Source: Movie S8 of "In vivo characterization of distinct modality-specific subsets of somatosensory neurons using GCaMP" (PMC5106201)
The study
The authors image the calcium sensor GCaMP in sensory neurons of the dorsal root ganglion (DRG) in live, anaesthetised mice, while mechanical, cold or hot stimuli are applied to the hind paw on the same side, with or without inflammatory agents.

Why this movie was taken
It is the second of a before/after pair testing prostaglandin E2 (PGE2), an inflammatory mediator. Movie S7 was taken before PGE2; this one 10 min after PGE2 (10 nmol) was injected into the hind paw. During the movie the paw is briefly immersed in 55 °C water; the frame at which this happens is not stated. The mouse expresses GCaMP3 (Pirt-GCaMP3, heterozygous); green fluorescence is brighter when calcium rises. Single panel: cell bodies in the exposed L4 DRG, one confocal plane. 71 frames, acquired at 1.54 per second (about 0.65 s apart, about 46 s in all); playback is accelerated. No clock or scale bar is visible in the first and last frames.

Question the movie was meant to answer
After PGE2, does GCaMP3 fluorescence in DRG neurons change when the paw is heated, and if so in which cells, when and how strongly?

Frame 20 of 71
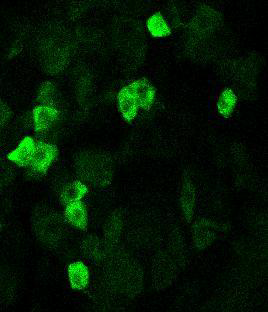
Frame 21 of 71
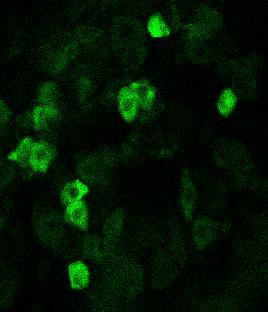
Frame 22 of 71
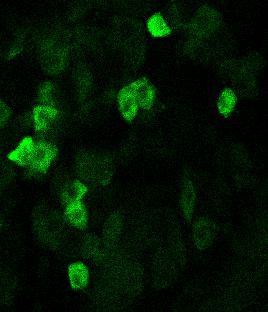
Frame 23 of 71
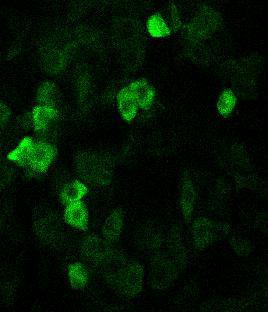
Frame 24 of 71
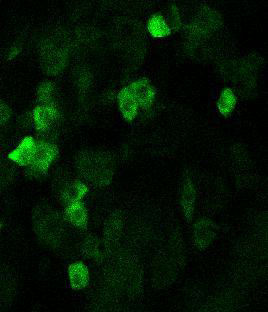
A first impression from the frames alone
Recovery in the compact soma has a shoulder: partial fall, a hold of several seconds, then a second fall. The compact soma falls from its peak to about half of its rise by about frame 27-33, changes little through frame 39, then drops to about a tenth by frame 48 and to rest near frame 50. A single exponential would not pause midway. The hold lies well below the display ceiling, so clipping of the display does not explain it. In other work, isolated DRG neurons given large calcium loads show a plateau while mitochondria release stored calcium, followed by a final recovery. A similar mitochondrial shoulder after natural heat in vivo would be notable. A low-rate afterdischarge that then stops is an equal alternative, and PGE2 could favour that too.

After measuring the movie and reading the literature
A heat-activated neuron's signal fades in steps
After heating of the inflamed paw, one of ten sampled sensory-cell regions shows a calcium signal that falls, nearly pauses and then falls faster again; part of the pause looks like a small focus shift, and its cause cannot be tested in this movie.

The tests that would settle the cause (when the paw left the water, a spike record, a volumetric trace, a mitochondrial blocker) cannot be run on this material. What follows separates what is seen from what is guessed.

Seen, in 1 of 10 responding regions: a compact neuron near the top edge brightens nearly sixfold within about 3 s, falls to about half by frame 26-27, changes little to frame 37, then falls to a tenth by frame 48. Whole-cell slopes are -9.8, -0.3 and -6.0 grey levels per frame. None of the other nine regions steepens again in the same windows, though their timing may differ. Clipping and in-plane drift do not explain it.

The pause is less flat than it looks. At frame 26 the margins dim to about 0.35-0.4 while the core is 0.74, and a non-responding neighbour brightens at frames 23-24, as a small change of plane would give. The bright core and the brightest tenth of pixels both fit a straight ramp better than a hold. A non-exponential recovery that steepens late survives; a standstill does not.

Untested: why. One cultured GCaMP3 neuron in the same paper, driven for 5 s at 10 Hz, recovers fast, slowly, then fast with no commanded spikes. Fig. 1D plots it; the 2 and 1 Hz recoveries look simple. Against a close match, that neuron too fits a ramp better than a hold. PMC6709205 reports a decay plateau in DRG neurons after more than 50 spikes. A large load can therefore give a stepped recovery without afterdischarge. Mitochondrial release is one inferred route.

Continued firing is nearly as likely. Fig. 6D marks heat for roughly 19-27 s by my reading, which would put the hold within the stimulus; 'afterdischarge' would then be the wrong word. But the bar may be an analysis window, Methods give no duration, and cells reach rest at different times.

The same neuron before PGE2 stays high and then falls, with breathing dips and no separable shoulder. Two heat cells in S5 hold high and then fall faster. PGE2 dependence is not shown.

I judge the observation partly confirmed and the mechanism undecided between intrinsic calcium handling (about 45%) and ongoing firing (about 35%). The paper does not discuss the shape but plots its culture counterpart, and similar unidentified heat traces in Fig. 6C. It is a single-cell instance of a known kind.

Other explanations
1. Continued or adapting firing during heat, ending when the stimulus or the firing stops: about 35%. For: Fig. 6D marks a 55 °C application bar of about 27 s by its scale bar, or about 19 s if the trace equals the 46 s movie (my reading at low resolution). Counted from f14 both include f27-37. Also, only one region shows the sequence, as a cell-specific spike pattern would. Against: Methods say 'transiently immersing', so the bar may be an analysis window. Cells reach rest at different times (B about f38, tri1 about f45, right cell about f65), so one common withdrawal does not set all the falls. Spikes untested.
2. Focus or motion alone: about 10%. For: rim dip at f26 and neighbour change; the core and brightest pixels prefer a ramp. Against: the core also departs from an exponential, the late steepening remains, and in-plane drift is below 1 px until about f57.
3. Afterdischarge sensitised by PGE2 after the water is removed: about 5%. Untestable without stimulus timing or spikes.
4. Clipping, sensor saturation or other: about 5%. No clipped pixels after f25; saturation would flatten the top, not the middle.

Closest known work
Nearest opened: PMC5106201 (source), Fig. 1D and S4, the same slope order in one cultured GCaMP3 neuron after a known train. Differs: culture, electrical drive, voltage clamp, no heat or PGE2.

PMC6709205 (passages opened): DRG parvalbumin neurons, GCaMP6s, show a plateau during decay or a slope change in the rise after more than 50 action potentials; mitochondrial uptake is cited as contributing with large loads. Differs: large low-threshold neurons, electrical stimulation.

PMC3481352 (search result only, not opened): plasma membrane calcium pump in injured sensory neurons.

Classical rat DRG work on mitochondrial plateaus is from memory; my searches did not retrieve it and it is not used as a test.

Left as new: only that a similar shape occurs in one nociceptor-like soma after natural heat in vivo, and Fig. 6C may already plot such traces.

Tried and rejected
Drift: below 1 px until about f57. Clipping: rejected for the hold. Local background: ring 11-17, subtraction changes nothing. Focus covariates from non-responding pixels weaken but do not remove the non-exponential shape. Subregions: the flat pause is strongest in the margins. Synchronous stimulus-off fall: not seen. Same cell before PGE2: breathing dips; ramp 270, sigmoid 275, hold 280, exponential 290, so no shoulder can be claimed. Hold model in S8, whole-recovery fits of 8 regions: it beats both the exponential and the ramp in 3 of 8 (top, A, right); right is only fast then slow; tri1 (ramp) and bottom (exponential) are ties; tip, B and tri2 prefer a ramp. So it is not a population feature. S4: ramp beats hold. S2: ROI landed on background flicker.

